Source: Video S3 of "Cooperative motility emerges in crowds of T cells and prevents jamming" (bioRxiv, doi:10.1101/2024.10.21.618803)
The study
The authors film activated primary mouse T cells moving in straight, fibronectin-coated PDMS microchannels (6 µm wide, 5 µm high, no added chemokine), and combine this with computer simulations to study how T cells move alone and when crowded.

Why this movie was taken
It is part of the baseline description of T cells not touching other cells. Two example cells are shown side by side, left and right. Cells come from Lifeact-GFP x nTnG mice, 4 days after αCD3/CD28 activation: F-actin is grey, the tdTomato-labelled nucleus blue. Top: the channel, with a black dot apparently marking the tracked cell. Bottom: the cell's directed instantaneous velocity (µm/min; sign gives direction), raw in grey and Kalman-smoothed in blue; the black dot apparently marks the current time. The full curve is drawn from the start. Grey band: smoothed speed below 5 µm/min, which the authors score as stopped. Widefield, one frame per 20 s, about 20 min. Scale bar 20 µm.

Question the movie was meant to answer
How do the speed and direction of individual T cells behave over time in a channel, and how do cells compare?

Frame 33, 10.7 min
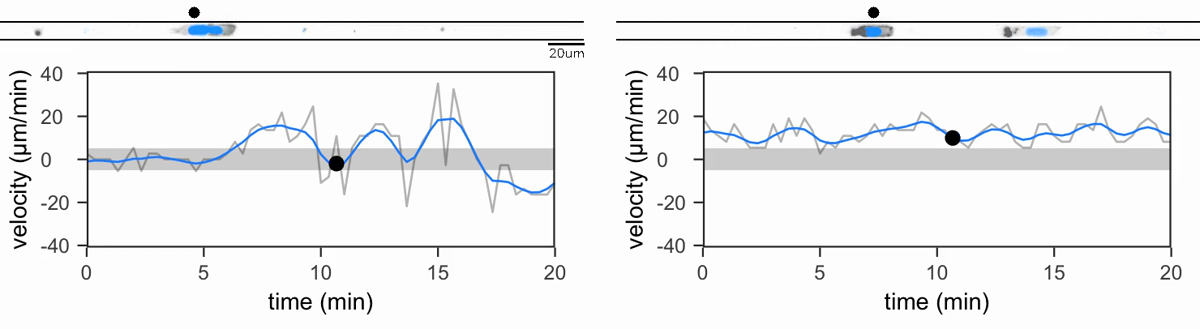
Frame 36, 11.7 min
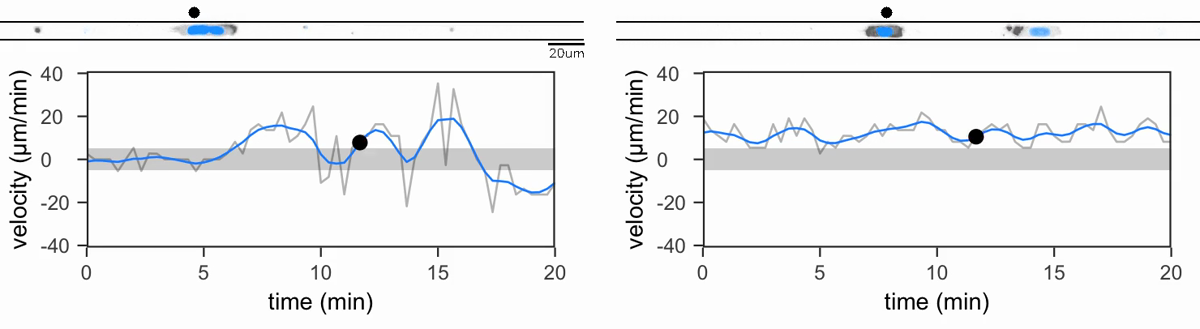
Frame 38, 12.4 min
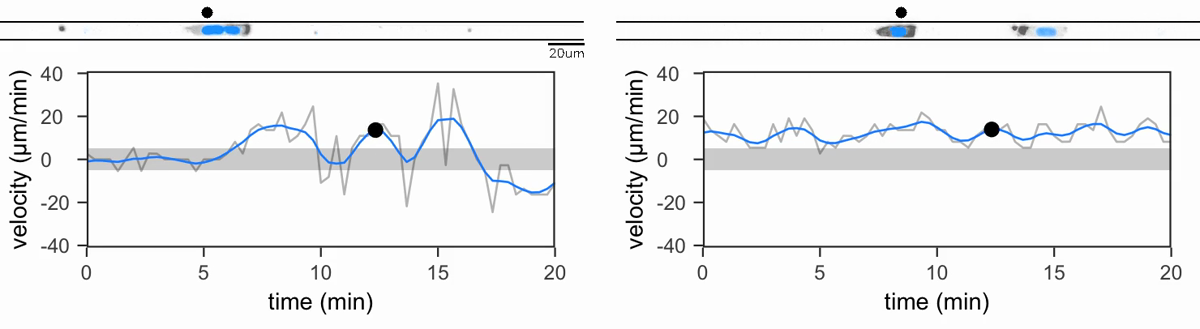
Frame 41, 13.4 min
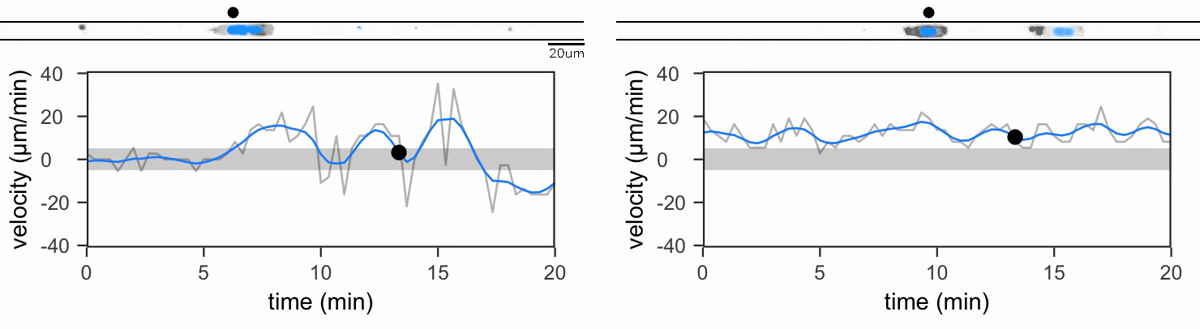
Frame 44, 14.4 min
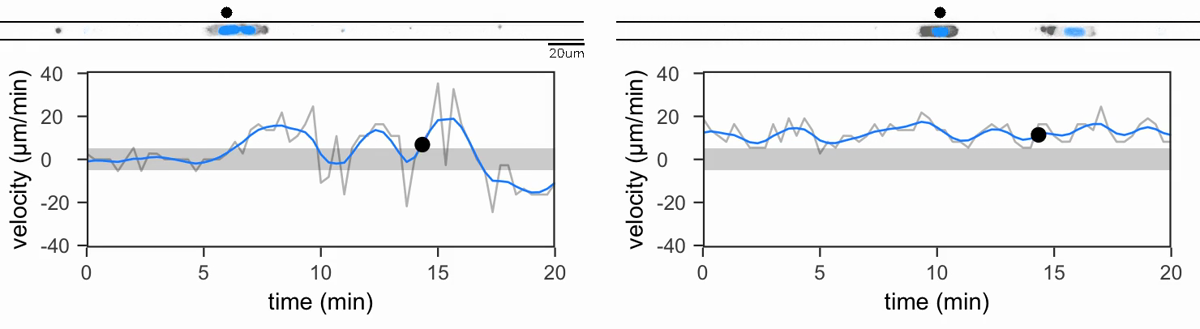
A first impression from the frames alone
Front actin cap fades before each loss of ground, and the end that rebuilds a cap predicts resume or reverse. In the frames, the Lifeact cap becomes diffuse at about 10.4, 13.4 and 17.0 min, each time before a backward shift. Twice it sharpens again at the same end (11.7, 14.4 min) before the body advances in the old direction. The third time the old front withdraws and a cap appears at the former rear at 18.7 min as the cell picks up speed. Inference: the motile axis may outlast loss of actin assembly, with a stall acting as a decision window in which the two ends compete. This is more specific than a random switch between stopped and moving states, but it rests on one cell and three setbacks.

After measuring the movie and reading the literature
T cells start reversing before building new fronts
In one film of mouse T cells in narrow channels, most lone cells that turned round (128 of 165 turns) were already moving back before the actin band at their new front began to brighten, so in these cells the band usually follows the change of direction and does not forecast it.

A T cell crawling in a channel carries a band of F-actin across its front. The first reader saw it fade in one cell of Video S3 before each loss of ground, and proposed that whichever end rebuilds the band decides whether the cell resumes or turns back.

What failed comes first. In Video S1, another recording, cap asymmetry did not tell resumption from reversal before movement restarted (about 72 isolated stops, shuttlers excluded: AUC 0.37 one frame before exit, 0.83 one frame after). Nor does fading generally come before turning: it began before the turn in 58 of 165 turns, at it in 39 and after it in 68.

What holds is narrower. In the S3 cell the front signal drops by about a third in 3 of 3 setbacks, in the same 20 s interval as the slowdown and before or with the backward shift. It sharpens about one frame before both resumptions. In the single reversal the cell has gone back about 9 µm before a clear cap appears at the new end. In S1, cap asymmetry follows velocity in 27 of 27 motile tracks, and large cap falls are commoner at turns than in steady runs (33% of 167 against 5% of 223). The new cap starts to rise after the turn in 128 of 165 turns, at it in 21 and before it in 16; without six regularly shuttling cells, 32, 4 and 6 of 42.

Some numbers point the other way. One frame before exit the future leading end was already slightly brighter in 22 of 36 resumptions and 28 of 40 non-shuttler reversals, and a dim early cap would be missed in widefield. The tracks are few and come from one recording.

What moves the cell back is untested. Debris on both sides of the S3 cell moves with it while it travels, so it nearly seals the channel. Shuttling cells in different channels are not synchronous (20 of 21 pairs), which argues against a chip-wide pressure pulse but not against local fluid load, recoil or contraction.

The paper shows this same cell's stops and turn (Fig 2d,e). In all six main figures, and in the passages read, I found no measurement of the cap. The nearest paper I opened, PMC8595366, shows stimulated HL60 cells in straight channels reversing before their Cdc42 polarity flips. What is left as new is the same order for F-actin in unstimulated primary T cells: a modest new case of known behaviour.

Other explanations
(1) Decision window: the first end to regain a cap sets direction. For: 2 of 2 resumptions in S3. Against: S3 reversal, AUCs, 128 of 165 late onsets; for resumption only weak support in S1 (22 of 36 brighter one frame before exit). 8% for reversals; for resumption open, about 25%.
(2) Passive push-back by fluid. For: debris moves with the left cell; backward shifts begin with no strong new cap. Against a chip-wide pulse: shuttling cells in different channels have different periods (16, 21, 25, 27 frames), and 20 of 21 channel-pair comparisons show no correlation beyond a shift null (the one at p = 0.02 is expected by chance). Flow local to one channel is untested, and debris cannot say whether the cell pushes fluid or the reverse. Sole cause 7%; contributor 25%.
(3) Elastic recoil or rear contraction after loss of front traction. Fits the front retreat in setback 1 (outline 69 to 64 px). Compatible with the main reading; untested.
(4) New front cap present but too dim for widefield and 4 px windows, so the delay is partly a detection delay. Not excluded; 15%.
(5) Focus, drift or bleaching artefact. Reversible, end-specific, repeated in S1; focus untested. 3%.

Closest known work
NEAREST: PMC8595366 (opened, passages). HL60 neutrophil-like cells in straight channels, optogenetically stimulated at the rear; direction flips at 27 s, before the Cdc42 cross-point at 51 s. Same: motion reverses before the front marker flips, in 1-D. Differs: stimulated, Cdc42, cell line; there Cdc42 began to rise at the new front almost immediately, before the flip. LEFT AS NEW: the same order for an F-actin cap in unstimulated primary T cells turning spontaneously.
PMC10150694 (opened, passages): HL60 fronts at a fork commit late, early asymmetry does not predict. Differs: two fronts, not opposite ends.
PMC7153896 (opened, passages): MDA-MB-231 cells lose the lamellipodium at lane ends and repolarise over ~100 min; quasi-periodic. Differs: lane ends, slow adherent cells.
PMC11495937 (opened, passages): imposed flow reverses confined tumour cells with actin redistribution. Differs: imposed flow.
PMC4262208 (opened, passages): persistent and frequently reversing Dictyostelium in channels. Differs: no cap timing at spontaneous turns in what I read.
PMC7850500 (not opened, abstract opening only).

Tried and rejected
First crops missed the channel. Stop-aligned falls occurred in only 63% of all stops (in the longer window of a check, 26 of 36 resume and 107 of 159 reverse), so fading is not universal. Half-rise timing alone is biased late because the cap keeps growing, so a 20% onset was added, with and without shuttlers and with two position measures. Cross-channel synchrony was then tested and not found. One debris track stops at a fixed mark (x~82) and is a poor flow tracer. Video S1 debris was not measured. Leads below one frame (20 s) cannot be resolved.

